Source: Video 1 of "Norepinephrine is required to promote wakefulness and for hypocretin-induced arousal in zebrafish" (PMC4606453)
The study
The authors use drugs, mutants, Hcrt overexpression and optogenetics in zebrafish larvae to test the role of norepinephrine in sleep and wakefulness, and how Hcrt neurons of the hypothalamus interact with the locus coeruleus (LC), a brainstem noradrenergic centre.

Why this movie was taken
It is one of a pair comparing larvae whose Hcrt neurons carry either channelrhodopsin-2 (ChR2-EYFP) or only EGFP. This one is the Tg(hcrt:EGFP) larva, without ChR2. At 5 days post fertilization the larva was paralysed, embedded in agarose and imaged by confocal microscopy (20x). The view is a region around one LC neuron soma expressing the calcium indicator GCaMP6s (brighter when calcium rises), shown in greyscale. Two trials are shown. Frames labelled 'Stimulation' mark when a separate region containing the Hcrt somata was illuminated with ten 0.3 s pulses of 488 nm light over 3.2 s; the LC was not imaged then. Imaging was at 4 Hz, for 30 s after each stimulation. No scale or clock is given.

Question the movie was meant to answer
Does GCaMP6s fluorescence in the LC neuron differ before and after light pulses to the Hcrt region in a larva without ChR2?

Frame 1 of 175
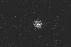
The LC neuron here is one of a small brainstem group that makes norepinephrine and sends it widely through the brain; in vertebrates generally, LC firing promotes arousal. Hcrt neurons in the hypothalamus, also wake-promoting, send axons toward the LC in zebrafish, so their activity could drive LC cells through Hcrt peptide or a co-released transmitter such as glutamate. When an LC neuron fires, voltage-gated channels admit calcium, which binds GCaMP6s and brightens it. This indicator decays over a second or more, so it reports bursts or changes in firing rate better than single spikes.

In this larva the Hcrt neurons carry only EGFP, so the blue pulses should not depolarize them through an opsin. The control therefore asks whether light alone excites the LC, for example through the retina, deep-brain photoreceptors or warming. Paralysis prevents movement but leaves sensory and arousal circuits working.

No stimulation label has appeared yet, so this is probably baseline. The soma stands out from the dim surrounding tissue, showing that it expresses GCaMP6s and has measurable resting fluorescence. One frame cannot separate indicator level from calcium level, so whether the cell is quiet or tonically firing remains open. The patchy texture within the soma is mostly compression, not subcellular calcium structure.

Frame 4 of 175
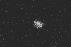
The LC neuron shows no clear calcium event, and its soma stays at roughly the same overall fluorescence before any stimulation label. Bright patches shift within the soma from one frame to the next without the whole cell brightening. A burst of spikes would probably look different: calcium entering through voltage-gated channels and spreading through a small soma should raise GCaMP6s across the cell, then fade gradually because the indicator releases calcium slowly. Patches that relocate between successive frames are better explained by low photon counts and compression than by local calcium release.

The steady signal fits either a quiet cell or one firing tonically at a fairly constant rate, since GCaMP6s would smooth regular low-frequency spikes into a plateau. These few frames cannot rule out small transients, but their flicker gives a first yardstick: a response after the light pulses would have to exceed it across the whole soma and persist over several frames.

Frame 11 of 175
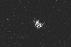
The LC neuron still shows no calcium event, and no stimulation label has appeared. Its soma keeps roughly the same overall fluorescence, with bright spots rearranging from frame to frame and no rise across the whole cell followed by a gradual fade. This makes a large burst within the interval unlikely, since GCaMP6s decays slowly enough that its signal should carry over several frames at 4 Hz. Sparse spikes, or steady tonic firing of the kind known from LC neurons in other vertebrates, could still be hidden in the flicker.

The soma briefly looks ring-like, with a darker centre. GCaMP is often kept out of the nucleus, which could produce such a ring, but the pattern does not persist from frame to frame, so noise explains it as well. The imaging laser is itself blue if GCaMP6s is excited in the usual way, so this baseline may already include some response to light; the test is whether the pulses to the Hcrt region add anything further.

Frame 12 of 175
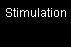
The Hcrt neurons are now receiving the blue pulses, but the LC neuron is not being imaged, so this frame says nothing about its calcium. In these Hcrt cells EGFP absorbs the light and re-emits most of it as fluorescence. Unlike ChR2, it opens no cation channel, so the pulses should not directly drive the cells to spike or release Hcrt or glutamate onto the LC.

Ten 0.3 s pulses within 3.2 s make the light nearly continuous. Scattered light could still reach the retina or deep-brain photoreceptors, and absorbed light could slightly warm the tissue. A brief LC response to light onset might largely fade before imaging resumes, whereas sustained or late firing should leave GCaMP6s raised in the first frames afterward. Those frames are the ones to compare with the preceding baseline, in which no clear calcium event appeared.

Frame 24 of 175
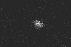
The LC neuron is back in view after the first set of light pulses and shows no clear calcium rise. Its soma is still a small, patchy bright spot in dim tissue, much as at baseline, and the brighter patch near its middle resembles the spots that shifted about before the light. If the pulses had set off strong, lasting firing, calcium should have filled the soma and GCaMP6s should have brightened the whole cell.

This fits Hcrt neurons that carry EGFP but no light-gated channel, and so probably gave the LC no extra excitatory input. It also argues against a large, sustained effect of scattered light or warming. One frame from this interval cannot exclude a small or brief response, which might have faded unseen during the pulses or soon after them. A slower response, such as one through peptide receptors, could still appear in later frames.

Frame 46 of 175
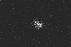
The LC neuron shows no calcium response to the first set of pulses, either carried over from the light or building later. Its soma starts this period at the opening level and ends roughly a tenth dimmer, while the bright patches rearrange as they did at baseline. A slow excitation, for example through G-protein-coupled Hcrt receptors, should have raised GCaMP6s gradually across the soma, and no such climb appears.

The small decline is not the tail of an unseen response, because such a tail would start above baseline and this one does not. In the companion ChR2 larva the LC soma reappears at about 3.3 times its baseline and still stands about twofold above it by this point, so a response of that kind could not have faded out of sight during the pulses. The slight dimming here could be bleaching, a small focus change or a little less tonic firing, and the signal cannot separate these. A few extra spikes would still escape detection, but the result is as expected if EGFP-bearing Hcrt neurons were not driven by the light.

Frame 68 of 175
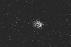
The LC neuron shows no late calcium rise in this part of the first post-pulse period, and its soma settles about 12% below the opening baseline. The level is flat here, apart from variation between neighbouring frames, and the darker spot now inside the cell does not persist, so it is weak evidence for a nucleus free of GCaMP6s.

The lower plateau has several possible causes. Bleaching or a slight focus change under continuous imaging would dim the soma without any change in activity. Less calcium entry would do the same: if the light had recruited lasting inhibition of a tonically firing cell, the soma should dim slowly and stay low. Without a long stretch imaged before the pulses, the movie cannot tell these apart, and the shift is small.

No spontaneous burst is evident either. Whatever lowered the signal, it is in the opposite direction to the excitation this control was meant to exclude, and it is too small to hide a sizeable rise.

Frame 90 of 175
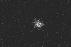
The LC neuron remains near rest, with no sign that the first set of pulses recruited a late response. Its soma is on average slightly brighter than in the preceding stretch but still below the opening baseline, and the swings up and down between frames are no larger than the earlier flicker. They lack the smooth rise and fade expected after a spike burst, so noise explains them better than a change in firing.

Tonic firing, if present, has probably stayed fairly even, because a sustained shift in rate should have moved GCaMP6s across the whole soma. An upstream arousal circuit woken by stray light could have acted on the LC late, but no such drive is visible.

The timing can be read roughly from the frames. The stimulation label lasted 12 frames, which at 4 Hz is 3 s and matches the 3.2 s of pulses, so this point is about 17 s after the light, long enough for most slow peptide effects to begin. With only 175 frames, two complete 30 s periods cannot both be shown.

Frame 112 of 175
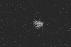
The LC neuron shows no calcium event late in the first post-pulse period, now about 22 s after the light if frames run at 4 Hz. Its soma fluorescence changes in texture but holds the same average level, about a tenth below the opening baseline. The more even look at the end comes without added brightness, so it does not suggest that calcium has spread through the cell.

In mammals, salient stimuli make LC neurons fire brief bursts and their tonic rate follows arousal; recordings in zebrafish report similar spontaneous rates (PMC11383618). A small event would probably be noticed here: in the companion ChR2 larva, the LC soma at this stage makes a modest extra rise, about a quarter of its opening baseline, that builds and fades over roughly ten frames. Nothing of that shape appears in this cell, so it is probably receiving little changing arousal drive, though single spikes could be missed.

No second stimulation label has appeared, so this is still the first trial and serves as a long record of the cell without further light on the Hcrt region.

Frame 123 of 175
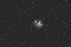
The LC neuron reaches the end of this stretch of the first post-pulse period, about 25 s after the light, with no rise across the soma and no gradual fade. It brightens for a single frame midway and is back down in the next, faster than GCaMP6s could release calcium, so noise explains it. A small bright spot near the edge of the cell could be read as local calcium entry, for instance at an active synapse, but it too is gone by the next sampled frames and has a dark spot beside it.

The soma keeps its place and approximate size, so gross drift is not hiding a large response. Its signal averages about a tenth less than before the first pulses, and one half of the cell has dimmed more than the other, which hints that a slight focus shift contributes along with any bleaching. The cell therefore still seems to be silent or firing at an even rate, with no visible swing in arousal drive. This is the level against which any response to further light should be judged.

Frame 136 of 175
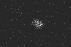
The LC neuron shows no calcium rise after the second set of blue pulses reached the Hcrt region. Its soma is as patchy as before the light, with the brightest spot shifted toward one edge but no brightening across the whole cell; it is slightly dimmer than in the frames just before the pulses, within the spread of single frames. Firing strong enough to outlast the pulses should have left GCaMP6s raised throughout so small a soma.

This repeats the test in the same cell after about 25 s of recovery, with the end of that recovery as its baseline. A second failure argues against the first being chance, for instance a moment when the LC was unresponsive. In the companion ChR2 larva the LC soma returns from its second pulses at about 2.6 times its opening baseline, having been far below that beforehand, so pulses of this length can leave a plain trace when Hcrt neurons carry the opsin. EGFP-only Hcrt neurons probably gave no such drive, and stray light or warming caused no large lasting excitation. A small response, or a slower one still to come, remains possible.

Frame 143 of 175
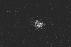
The LC neuron stays flat in this stretch after the second set of pulses, with no sustained rise and no fading tail of a response begun during the light. Its average level is about 8% below that just before these pulses and nearly a fifth below the movie's opening. Over these frames the soma looks compact, then more diffuse, then patchy again; these reversals stay within the earlier flicker, and the bright clusters now in the lower part of the cell were not building up steadily beforehand.

Repeated light has therefore not built up excitation in the LC, as might happen if stray light or warming gradually sensitized an arousal pathway. The small loss of signal continues the slow decline seen since the first pulses, as bleaching or a focus change would produce, although slightly reduced tonic firing cannot be excluded.

One limit applies to the whole control: no clear calcium event has been seen in this cell, so the movie does not itself prove that its GCaMP6s would report a burst. The ChR2 larva shows that the method detects a large response, but in a different animal.

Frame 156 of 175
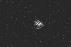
The LC neuron remains quiet, and the slower response left open after the second set of pulses has not appeared so far. Its soma dims slightly, then recovers, and is briefly as bright as at the start of the movie for one frame before falling back in the next. Such a drop within a single frame is faster than GCaMP6s can release calcium, so this peak is noise rather than a burst. Peptide signalling through Hcrt receptors would probably build over seconds and persist, and the average level here, about 15% below the opening baseline, gives it no support.

The dimming could be read as a pause in tonic firing. In mammals, LC bursts are often followed by a pause, partly because released norepinephrine acts on inhibitory autoreceptors. Here no burst is seen beforehand and the dip is small and brief, so noise is the simpler explanation. The pointed side of the soma now could suggest the base of a neurite, but the outline changes too much between frames to show one.

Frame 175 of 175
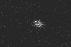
The LC neuron ends the movie without a late response to the second set of pulses, about 10 s after them at 4 Hz. Its soma looks a little dimmer and more diffuse partway through, dips again for about five frames near the end, then regains the average of this record. The dips barely exceed chance for a signal this noisy, so they are weak evidence for a pause in firing.

Across both trials, GCaMP6s never rises above the opening baseline in a sustained way after the light. Instead it declines slowly, ending about 17% lower, probably from bleaching or focus, though reduced tonic firing is possible. In the companion ChR2 larva the same pulses leave the LC soma at about 3.3 and then 2.6 times its opening baseline, fading over several seconds. A response of that time course here can have been no larger than about a tenth of baseline. Light on EGFP-only Hcrt neurons therefore probably did not drive strong, lasting LC firing, and the contrast favours opsin-driven Hcrt activity as the cause of the rise.

The second negative is weaker for slow effects, because only 40 frames follow it against 100 after the first. A few extra spikes also remain possible, and one cell per condition cannot replace averaged traces from several larvae.

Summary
LC neurons release norepinephrine across the brain, and zebrafish Hcrt neurons send axons to them (PMC10213024). When an LC cell fires, calcium enters through voltage-gated channels and brightens GCaMP6s, so bursts should appear as whole-soma rises that fade slowly. Here the Hcrt cells carry EGFP, which absorbs blue light but opens no channel.

At baseline (frames 1-11) the LC soma held an even signal, consistent with silence or regular tonic firing. Light reached the Hcrt region at frames 12-23, while the LC went unimaged. At frames 24-27 the soma was back at its opening level; it then eased down and averaged about 10% below baseline to frame 123. A second set of pulses filled frames 124-135, and to frame 175 the soma averaged about 17% below the opening. No sustained rise followed either set. Single frames varied by about 8% with no carry-over to the next frame, as noise would, unlike a slow indicator following calcium. Each label lasts 12 frames, or 3 s at 4 Hz, so the records after the light last about 25 s and 10 s.

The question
There is no increase: GCaMP6s in this LC neuron is not higher after the pulses than before in either trial. Compare frames 1-11 with 24-123, and 112-123 with 136-175. It is slightly lower, about 5% between neighbouring windows in the first trial and 7% in the second, close to the measurement noise and part of a slow decline. Bleaching, a small focus shift or reduced tonic firing could cause this.

The movie answers the question for this cell. In the companion ChR2 larva the LC soma reappears at about 3.3 and 2.6 times its opening baseline and takes several seconds to fade. A response of that time course here was below about a tenth of baseline, so light without ChR2, whether through stray light, warming or the Hcrt cells, does not reproduce it. A few spikes, a brief response ending during the pulses, or slow effects after the shorter second record remain possible. No calcium event ever appeared, so this cell's ability to report one is unproven, and measured traces from several larvae are needed.

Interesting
1. The LC neuron showed no spontaneous event, although the ChR2 larva's LC cell made a modest rise about 18 s after its first pulses. I am fairly sure large bursts were absent, but unsure whether this cell is silent or firing regularly. Cell-attached recording during imaging would decide, and a touch or tail shock would test whether its GCaMP6s can report firing.

2. Blue light aimed at the forebrain did not visibly rouse the LC, although zebrafish larvae respond to light changes through both eyes and deep-brain photoreceptors (PMC5267475). The pathway may not reach this cell, or imaging light may already have adapted it. Confidence is low to moderate. Two-photon imaging in dark-adapted larvae, with and without eyes, could test this, ideally recording during the pulses.

3. The soma dimmed slowly after the light instead of brightening, and one half dimmed more than the other. Bleaching and focus are the likeliest causes, but weak light-evoked inhibition of tonic firing would look similar; confidence is low. Equally long imaging without pulses, with a calcium-independent reference fluorophore in the same cell, would separate these.

